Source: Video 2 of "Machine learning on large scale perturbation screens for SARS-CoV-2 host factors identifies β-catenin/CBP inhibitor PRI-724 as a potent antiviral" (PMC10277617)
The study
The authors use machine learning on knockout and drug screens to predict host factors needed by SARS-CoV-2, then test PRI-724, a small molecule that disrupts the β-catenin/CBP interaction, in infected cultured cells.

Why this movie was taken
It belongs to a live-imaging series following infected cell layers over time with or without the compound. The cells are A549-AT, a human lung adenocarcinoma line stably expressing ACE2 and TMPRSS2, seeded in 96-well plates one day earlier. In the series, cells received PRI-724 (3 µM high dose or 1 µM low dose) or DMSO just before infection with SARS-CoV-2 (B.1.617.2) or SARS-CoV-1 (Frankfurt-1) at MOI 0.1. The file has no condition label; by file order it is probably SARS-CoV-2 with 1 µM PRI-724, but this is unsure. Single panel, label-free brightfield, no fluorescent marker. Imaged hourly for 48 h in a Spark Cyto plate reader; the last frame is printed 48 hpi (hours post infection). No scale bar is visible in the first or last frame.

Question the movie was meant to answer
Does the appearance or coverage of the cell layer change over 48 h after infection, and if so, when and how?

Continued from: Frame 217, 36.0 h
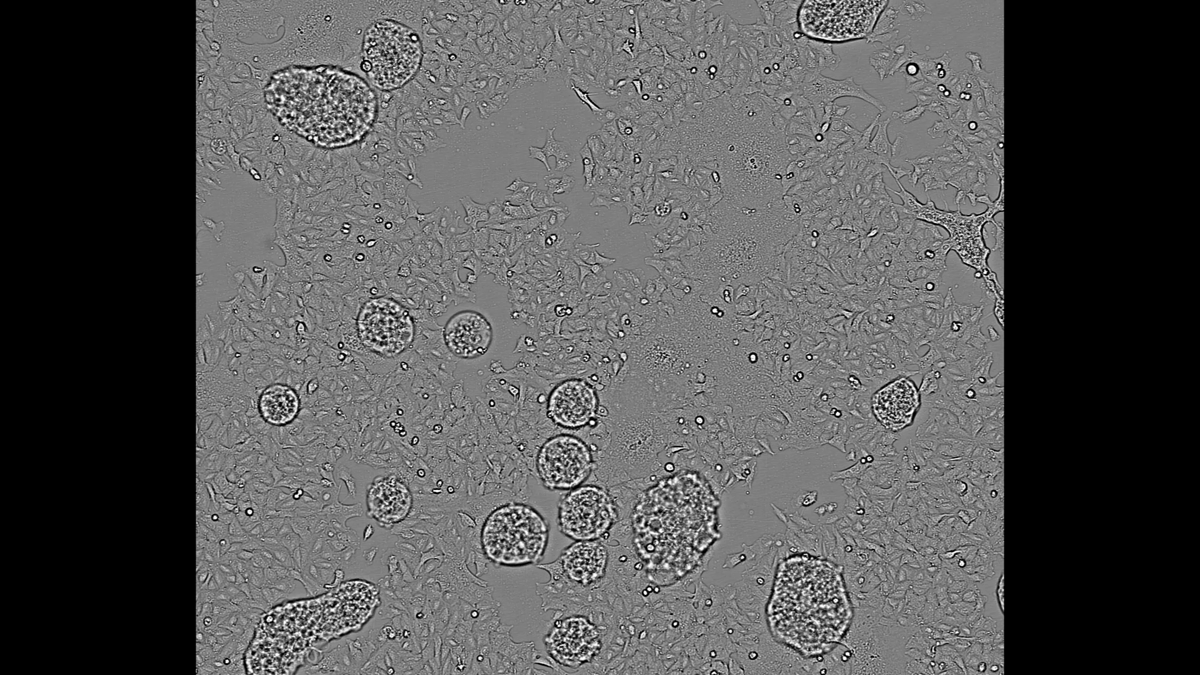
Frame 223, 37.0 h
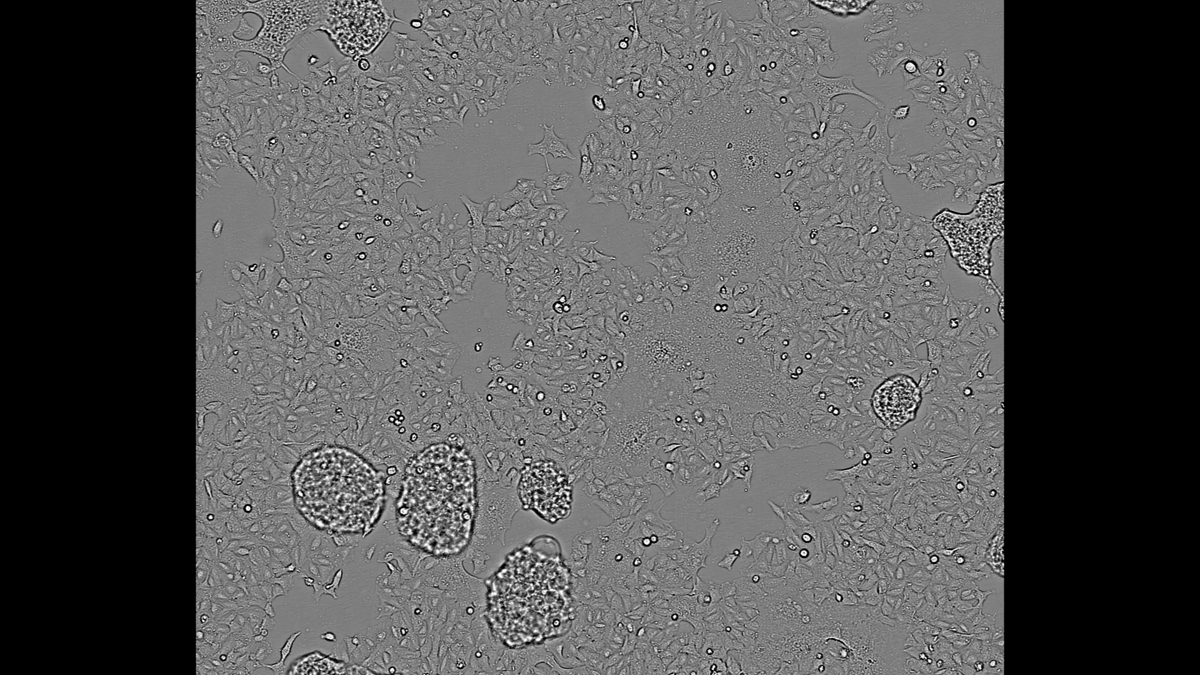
Contraction and loss of adhesion continue focus by focus. The syncytium strung along the right edge at 36 h is now a dense body with concave sides and a few remaining attachments. In the upper left corner, a flat syncytium has thickened into a granular sheet with curved free edges, so it is probably starting the same retraction.

Most of the drifting bodies have left or moved, uncovering sheet that was still there. The field beneath the large lower-right mass remains flat with its clustered nucleus-like bodies, so that mass was a drifter and the local collapse I considered did not happen. The compact body at the right has not moved, which supports residual anchorage.

Of the masses now in the lower left, one carries a clear, smooth dome, probably a large bleb where membrane has separated from the cortex; this may mark failing integrity, but rupture is not seen.

The central syncytia stay spread, and unfused cells still line the gaps without clearly closing them.

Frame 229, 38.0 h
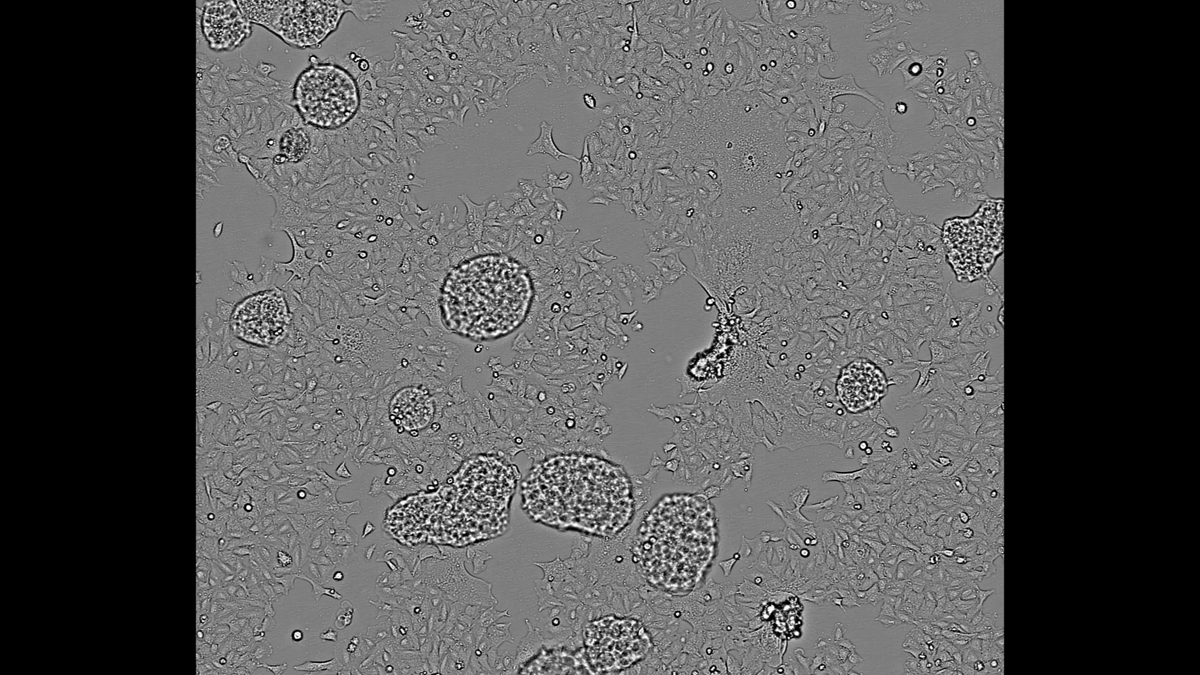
The lower of the central syncytia, which had resisted so long, now fails. Its flat field and clustered nucleus-like bodies are gone from the side facing the middle of the layer, leaving bare plastic, while a dense crumpled ridge has gathered toward the opposite margin, with strands still running to the sheet. The cytoplasm has probably peeled from one edge and been drawn by actomyosin toward the side that still grips. The smaller field at lower right has likewise shrunk to a rough, tethered clump. Both look more crumpled than the rounded masses, perhaps an earlier stage of collapse or cells losing integrity; one frame cannot say.

The right-edge syncytium has shed most attachments and rounded further, and the upper-left corner sheet is compacting. The compact body at the right has now shifted, so its residual anchorage has probably given way. Other drifters have rearranged, and the domed mass cannot be traced confidently.

The upper central syncytium stays largely spread, and unfused cells remain attached around the new gap.

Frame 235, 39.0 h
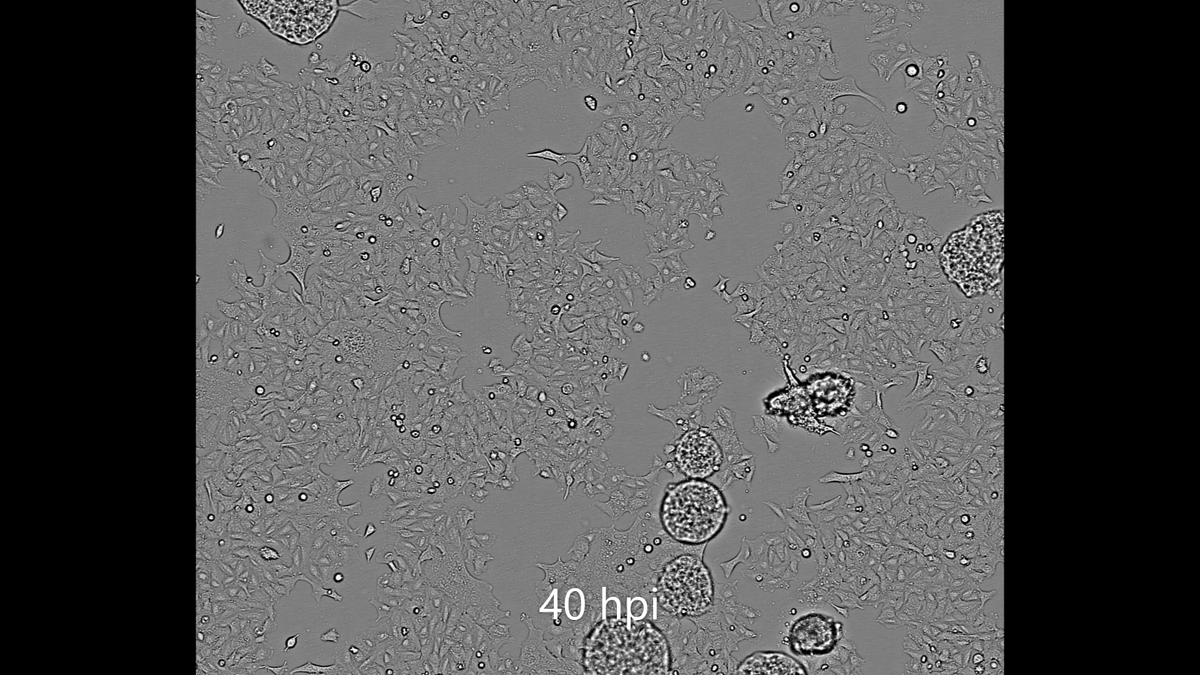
The upper central syncytium, largely spread an hour ago, has now failed together with the rest of the lower one. Both flat fields have become bare plastic, joining the central gaps into one long denuded strip. A new dense, two-part mass with crumpled edges and branching strands sits at the strip's right margin, probably the cytoplasm of one or both fields drawn toward the last gripping side. Their near-simultaneous collapse suggests a shared cytoplasm, or that one peeling edge unloaded the other. The previously compact body nearby is gone, so it may have drifted off or be the mass's rounder lobe.

The crumpled lower-right clump is now rounder and slightly displaced, favouring an intermediate stage of collapse over disintegration there. The upper-left body has also rounded, keeping a thin tether.

Many drifters have left or rearranged. Unfused cells, including a small central island, still hold on beside the gaps without closing them, and a flat syncytium persists at lower centre.

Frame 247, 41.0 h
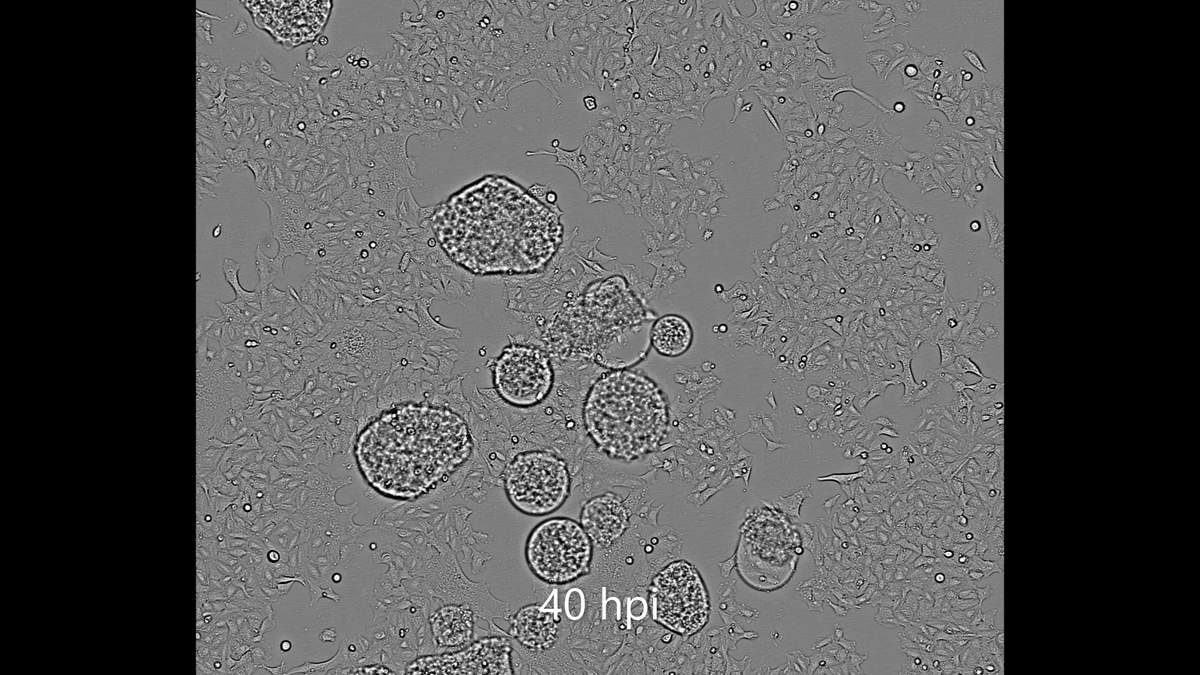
The detached syncytia now show clearer signs of failing as cells. A body near the lower right, probably the crumpled clump seen there at 39 h, carries a clear, smooth cap at 40 h. By 41 h the cap is larger and faces a new direction, so the body has turned, and its granular contents look fainter and confined to one side. A larger ragged mass near the centre has a similar cap; it may be the two-part mass from the central strip, which draws in its strands by 40 h and is gone by 41 h, leaving bare plastic. If so, both crumpled collapses led on to swelling. The plasma membrane has probably lifted off a weakening cortex as water entered, as in late necrotic swelling. In spike-driven syncytia of other cells, membrane bubbles and rupture mark gasdermin-E pyroptosis (PMC8384103); rupture is not seen here, and most bodies keep firm outlines.

Other large bodies mostly arrive as drifters. Flat syncytia persist at lower centre and left, and a new one is probably forming: the cells left of the mid-left gap, arched at its edge at 39 h, are by 41 h a granular, borderless lobe. The small central island of unfused cells holds on without closing the gap.

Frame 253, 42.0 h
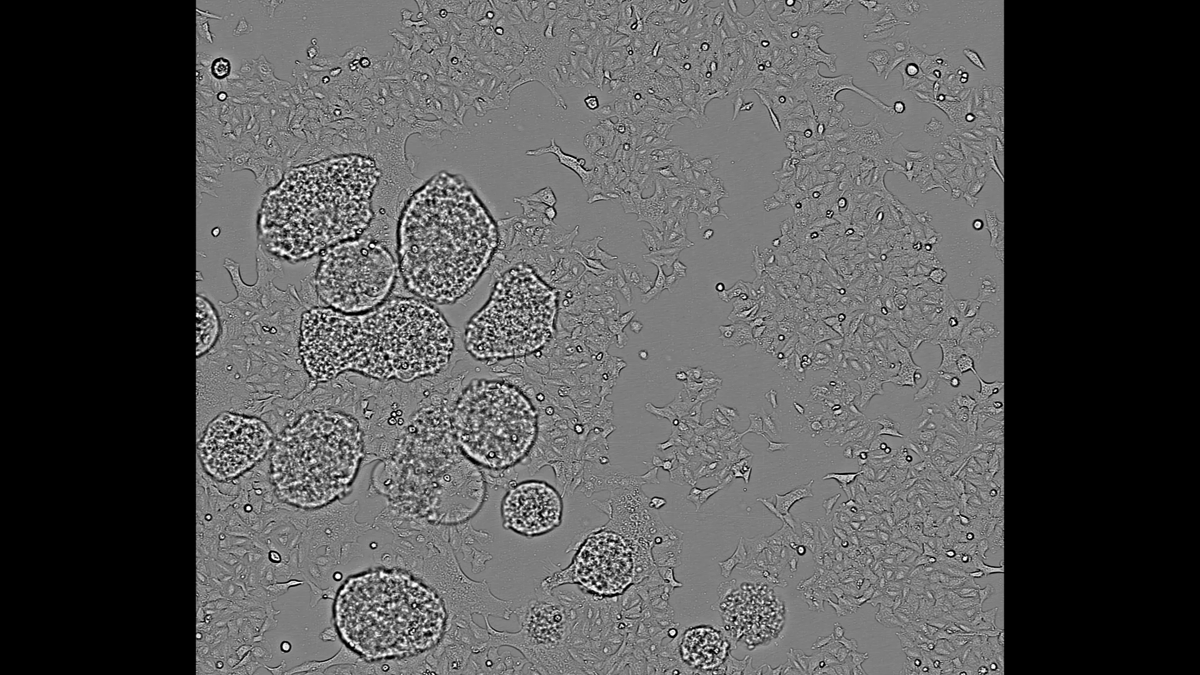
The floating syncytia go on failing as cells. The ragged capped mass from the centre probably reappears farther left, now faint and diffuse, with a second clear blister on its other side. A swelling cytoplasm would look like this: water enters, the membrane lifts from a weakened cortex, and the contents dilute. Below it, a granular body stays near its site but loses its crisp border. Membrane rupture could explain that, although a change in focus would look similar. The capped body at lower right cannot be traced confidently. Most of the large masses now crowded on the left keep firm outlines and are probably drifters, so loss of integrity is not synchronous.

The flat lower-centre syncytium still grips, with its nucleus-like bodies standing out as clustered rings. The dense mass at its edge, with a stretched foot, may be part of it starting to retract or a drifter resting on it. Unfused cells keep their places, including the small central island, without visibly closing the gap.

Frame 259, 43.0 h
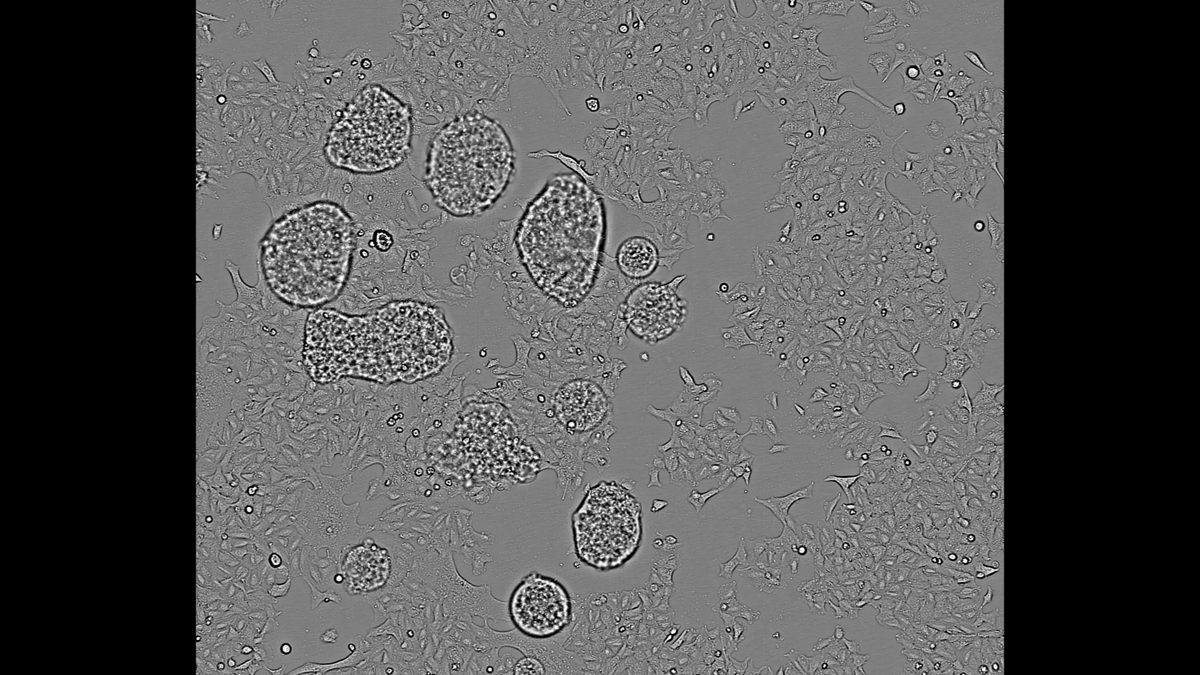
The large flat syncytium at lower centre has now failed. Its field of clustered nucleus-like bodies is bare plastic, and the dense mass with the stretched foot has left its edge. A compact oval body lies over the new gap, probably the contracted syncytium or part of it, although a drifter could have arrived there. As with earlier foci, adhesion that had held for at least three hours gave way within one, while the unfused cells beside it stayed attached. Other flat syncytia still grip to its left and at the upper left, so failure remains asynchronous.

The diffuse, blistered body is no longer recognisable. A ragged, roughly triangular mass with a crumbling edge now lies close by. If it is the same body, its blisters have probably burst or deflated, but it could be another drifter.

Most other detached bodies have moved or left, exposing persisting sheet. The two-lobed mass on the left, absent at 41 h, has hardly moved since 42 h, so it is a drifter that has probably settled for now. The small central island survives, and unfused cells still do not visibly close the gaps.

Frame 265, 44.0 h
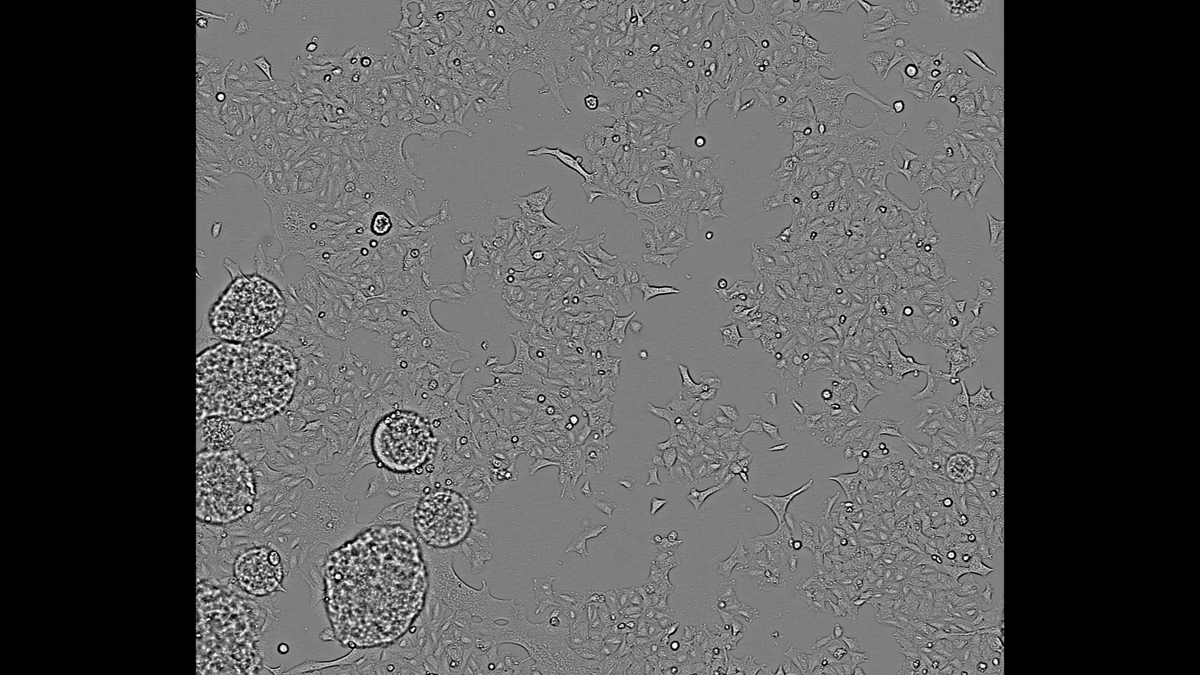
The detached syncytia have swept off most of the layer, showing what still grips the plate. The oval body over the lower-centre gap has gone, whether a detached syncytium or a drifter, and uncovers a stretched, unfused cell clinging alone to bare plastic. The masses on the left, including the two-lobed one, have moved too, exposing mostly persisting sheet with older-looking gaps. Large bodies now crowd the lower-left edge, probably carried there by medium movement, though individual matches are unsafe.

The uncovered gap margins show that the survivors are themselves fusing. Between the upper gaps, along the mid-left gap and at the upper right, cells that were separate hours earlier now form smooth, concave-edged fields with clustered nucleus-like bodies, one of them arched around a clear hole. Flat syncytia also spread beside the lower-centre gap and at the upper left. Infection has therefore probably reached cells that escaped the first wave.

The ragged triangular mass is no longer recognisable, so its disintegration remains unproven. One round body has a clear crescent inside its rim, probably early membrane lifting. The central island survives, and unfused cells still do not visibly close the gaps.

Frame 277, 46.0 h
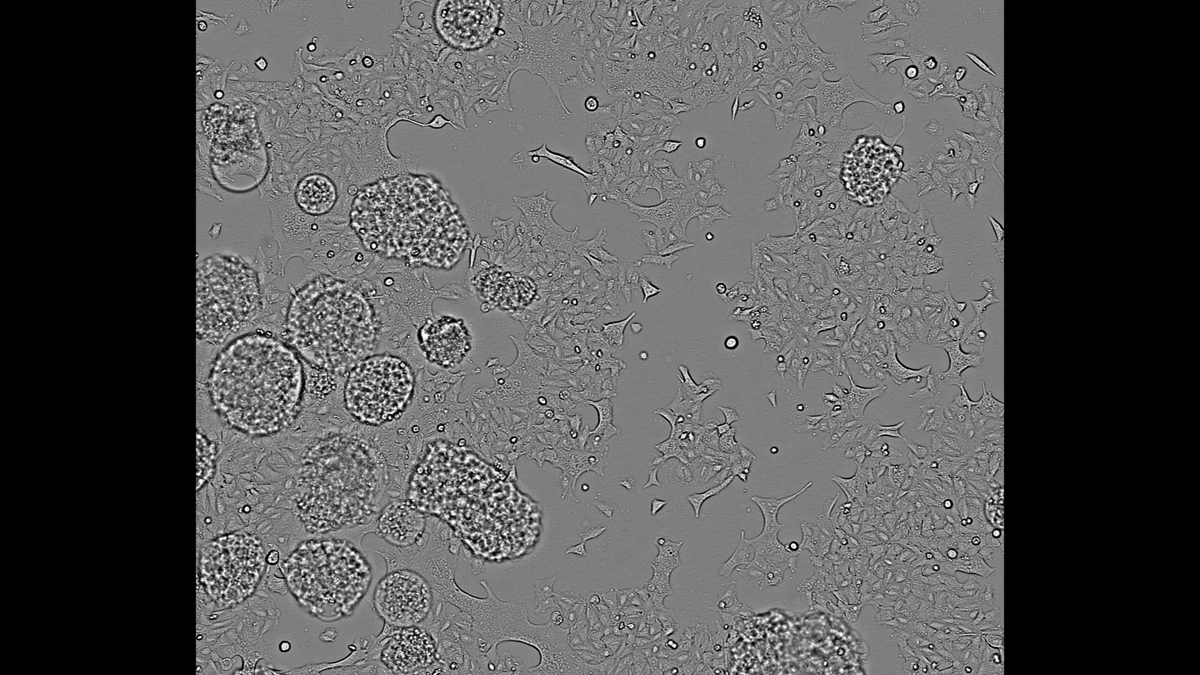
Even late in infection, flat syncytia begin to pull away while fusion keeps adding new ones at the gap margins. The upper-left syncytium's free edge thickens by 45 h and has drawn back slightly by 46 h, leaving a stretched cell at the gap. Within the lower-centre syncytium an opening widens behind a thick, arched rim, probably a hole held open by cortical tension, though most of the field still grips. A finger of cells beside that gap, in which separate cells could still be made out at 43 to 44 h, now looks smoother, borderless and concave-edged, so it has probably fused.

Nearly twenty detached bodies cover much of the left side at 46 h; their hourly reshuffling marks most as drifters. One carries a large clear dome with its contents packed behind it, strengthening the late-swelling reading. Paler, blurred ones may be failing too, or simply out of focus.

The lone stretched cell is now two parts joined by a thin waist: division, thinning or two cells separating. The central island survives with more concave edges, and the gaps remain open.

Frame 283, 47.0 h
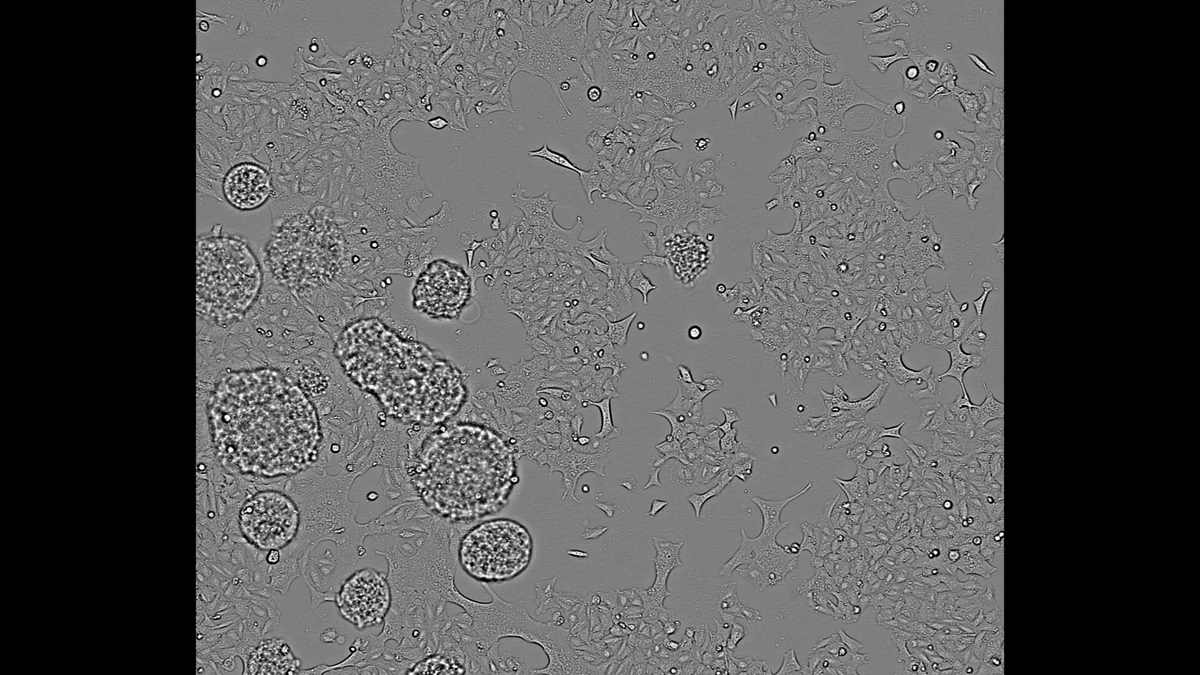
The syncytia that had begun to pull away do not fail together. The upper-left one still grips: the stretched cell at the gap has lost its link to the syncytium's edge and become compact, while that edge has thinned and moved little. Losing this tether may have eased the tension there. In the lower-centre syncytium the opening behind its arched rim grows to roughly twice its size in this hour, as cortical tension around a hole would do, yet most of the field stays spread. The fused-looking finger narrows in the middle with deeper concave sides, so it is probably contracting between its remaining adhesions.

The two-part stretched cell has separated: one part stays flat, the other is a small, bright spindle. Late division remains possible, but the unequal outcome better fits two cells parting, with one losing adhesion.

Fewer detached bodies lie over the layer, exposing mostly persisting sheet. One ragged body now shows a faint clear blister, consistent with late swelling. The central island survives, and the gaps stay open.

